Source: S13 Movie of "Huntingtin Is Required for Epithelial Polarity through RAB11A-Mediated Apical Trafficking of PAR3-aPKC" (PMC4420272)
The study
The authors grow MDCK (dog kidney epithelial) cells in Matrigel, where single cells multiply into three-dimensional cysts, and test what the protein huntingtin and the trafficking GTPase RAB11A do in vesicle movement and epithelial polarity.

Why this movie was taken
It belongs to a set comparing RAB11A variants. This cyst is from control cells (huntingtin not depleted), grown for 4 days and transfected with GFP-tagged RAB11A S22N, a dominant-negative form. Living cysts were incubated with 4 µM FM4-64, a lipophilic dye that labels membranes and endocytic vesicles, for 30 min before observation. There is one greyscale panel, presumably the FM4-64 signal; the channel is not labelled. Frames are described as maximum intensity projections of 50 spinning-disk confocal planes (0.6 µm apart in the caption, 1 µm in the methods). Imaging was every 5 min for 2 h, but this file has only 4 frames, so the interval between them is uncertain. No clock or scale bar is visible.

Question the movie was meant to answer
In a cyst expressing this RAB11A variant, where is the dye, and does its distribution change over time?

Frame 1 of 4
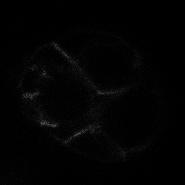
MDCK cells in Matrigel normally build a hollow ball one cell thick: each cell keeps its basal surface against the matrix, lateral membranes against its neighbours and an apical membrane facing a central lumen. In other work, RAB11-positive endosomes carry apical proteins toward the site where that lumen opens, and after 4 days such cultures mostly form single-lumen cysts (PMC4976216); huntingtin is thought to help in this trafficking. Here huntingtin is present, but GFP-RAB11A S22N, which is expected to stay GDP-bound and block endogenous RAB11A, should impair this route. FM4-64 inserts into exposed plasma membrane and enters cells mainly by endocytosis, so its position reports how membrane is taken up and sorted.

At this point, after at least 30 min in dye, most of the detectable label lies on what are probably lateral cell-cell contacts: straight segments running inward from the periphery, with only a faint outer, basal contour. A few spots near one edge may be endocytic vesicles, and a weak haze lies near the inner ends of some contacts. In the upper part of the cyst a very faint inner arc, about a fifth as bright as the long contact, already separates a rounded dark region from the basal contour. No bright apical cluster or single dye-lined central lumen is evident. The large dark areas could be cell interiors, nuclei or lumens; without an apical marker I cannot tell, and the faint signal could hide dim vesicles. Nor does this panel show which cells express the GFP construct.

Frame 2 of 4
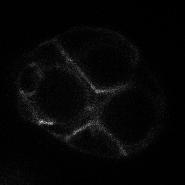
The cells keep their arrangement while FM4-64 signal rises about 2.3-fold along the main lateral contacts and about twofold at the basal periphery. The same lateral contacts persist as more continuous lines, and one that was barely visible, bounding the lens-shaped basal compartment, gains more than its neighbours, rising about fourfold. A faint haze outside the cyst rises by a similar factor, so most of the shared increase is better explained by more dye in the preparation or by brighter imaging than by faster uptake in these cells. The uneven gain of the one contact could come from a small change of plane.

The large dark areas stay smooth and rounded, with weak label around them that is only about a sixth to a third as bright as the long contact. They are therefore not simply whole cell bodies filled to their contacts, but may be nuclei, vacuoles or lumens. The earlier possible vesicles near the edge now look more like part of a curved membrane around a small compartment.

Between the inner ends of the central contacts, a faint spot now stands out from the haze. It could be endocytic vesicles gathering near a prospective apical site, or a contact seen obliquely. No single, dye-lined central lumen is evident, which would fit impaired RAB11A delivery but cannot establish it alone.

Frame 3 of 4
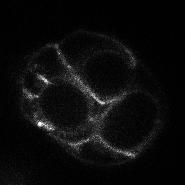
The cells show FM4-64 around their smooth, rounded dark regions as well as on their lateral membranes, but this inner label has mostly brightened with the rest. The long contact roughly doubles; the weak rims around the dark regions, including the arc inside the upper basal contour, gain only slightly more. Both could be seen faintly before, so endocytosed dye may be spreading through internal membranes, but this frame gives no clear sign of a sudden shift inward. The dark regions could be nuclei, which exclude the dye, with endosomes packed around them. They could equally be vacuoles or several small lumens, because the crescent between the upper arc and the basal surface is about as dye-poor as the rounded region itself, and might be the cell body.

The lateral contacts persist, and part of the long upper one is broader. This could reflect vesicles beneath the membrane or a contact tilting as the cyst shifts. The membrane beside the small edge compartment is bright again as a distinct segment; it was relatively bright as spots in the first frame and dim in the second, so a change of plane may explain it.

In the centre, the haze and its faint spot move with the surrounding cells, favouring a real structure over noise. Faint borders converge more clearly around a small darker wedge, possibly a tiny lumen or just cytoplasm. The dye still outlines no single central lumen, consistent with impaired RAB11A-dependent delivery but not proof of it.

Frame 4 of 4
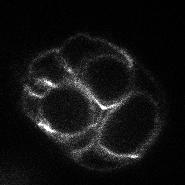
The cells hold more visible FM4-64 at their surfaces and inside, yet still show no single dye-lined central lumen. The basal contours of the upper cells are now nearly continuous, and the weak label under the central large dark region has sharpened into an arc. This arc brightens about 2.7-fold while the long contact rises only about 1.5-fold, so general dye loading does not fully explain it. Endocytosed dye may have accumulated there, but the nearby contact has moved outward and not brightened, so a change of plane could also have brought the arc into view.

Dye-poor space separates the arc from the cyst's outer border. The arc could be endosomes or other internal membrane packed around a nucleus, with cytoplasm outside it; or it could line a vacuole or a small lumen, with the cell body outside it. If the rounded regions are lumens, some of this label is apical membrane and the cyst has several lumens rather than one. The dye alone cannot decide.

The faint central spot now seems to belong to this arc, making a separate apical vesicle cluster less likely, and the possible tiny central lumen is no longer resolved between its borders. The upper cell's inner corner brightens no more than the long contact, so it gives no sign of a growing apical patch. Overall, dye lies at cell-cell contacts, parts of the periphery and the rims of the rounded regions. In the set's plain control cyst the dye comes to outline one central lumen; its absence here fits disturbed apical delivery, although one cyst of each kind cannot prove the cause.

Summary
MDCK cells build a cyst by delivering apical membrane, partly through RAB11 endosomes, to a shared site where a lumen opens, and in other work 4-day cultures form mostly single-lumen cysts (PMC4976216). FM4-64 enters exposed membrane and moves inward mainly by endocytosis. Tight junctions should keep such a dye out of a sealed lumen, so lumen-lining dye would imply transcytosis or leakage.

In frame 1, after at least 30 min in dye, the cells are labelled mainly along pieces of lateral contact, with very faint rims already present around rounded dark regions. By frame 2 the contacts are more continuous and a faint spot stands out between the central cells. In frame 3 the rims are easier to see but have brightened little more than the contacts. By frame 4 the arc under the central dark region has gained about twice as much as the long contact, and the basal contours are stronger, but no single dye-lined central lumen has opened. Cell arrangement is largely retained. From first frame to last, the long contact and the basal contour both brighten about sevenfold and a faint haze outside the cyst about sixfold, so much of the rise is shared and points to dye loading or imaging rather than uptake by the cells alone. If the four frames span the stated 2 h they are about 40 min apart, but this is unconfirmed. The crisp dark interiors look more like thin optical sections than full projections, and contacts move unevenly between frames, so changes of plane may contribute.

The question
The movie answers this partly. In all four frames FM4-64 is strong at probable cell-cell contacts, with weaker label at most of the basal periphery. Internal rims are present throughout and one arc strengthens clearly in frame 4. The dye increases but does not come to outline a single central apical surface; the central spot is absorbed into the arc.

Other movies of the set give a comparison. In the plain control cyst the dye starts mainly on lateral and basal membranes and by frames 3 and 4 lines one central lumen. Control cysts expressing wild-type RAB11A or the active Q70L form also show one dye-lined lumen. The huntingtin-depleted cyst with S22N, like this one, is divided into several rounded compartments without a single central lumen. This supports disturbed apical delivery or lumen organisation with S22N. It does not prove it: these are single cysts, there is no apical marker or visible GFP here, and if the rounded regions are separate lumens, dye may be reaching apical membrane in several places.

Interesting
1. The rounded dark regions could be nuclei, vacuoles or multiple lumens. In the upper cell, the crescent between the dark region and the basal surface is equally dye-poor in frame 4, and in the control cysts dark cell bodies lie in just this way outside a round lumen. If the rounded region is a nucleus, it sits unusually far from the basal surface. Low confidence either way. A DNA dye with podocalyxin and ZO-1 staining would test this.

2. A small compartment at the cyst edge has an inner border that is relatively bright in frames 1, 3 and 4 but dim in frame 2. This fluctuation suggests a changing plane more than steady dye accumulation. It could be the tip of a cell or an ectopic lumen; in other MDCK work, correct targeting of RAB11/FIP5 endosomes is needed for a single lumen (PMC4976216). Low confidence. Podocalyxin and ZO-1 staining, with full z-stacks, would distinguish them.

3. One short peripheral segment, on the same side of the cyst as that compartment, stays among the brightest structures in every frame. Its persistence is clear, its cause is not: folded or overlapping membrane, or a stable cluster of endosomes. E-cadherin and early-endosome markers, plus photobleaching of FM4-64, could separate these.

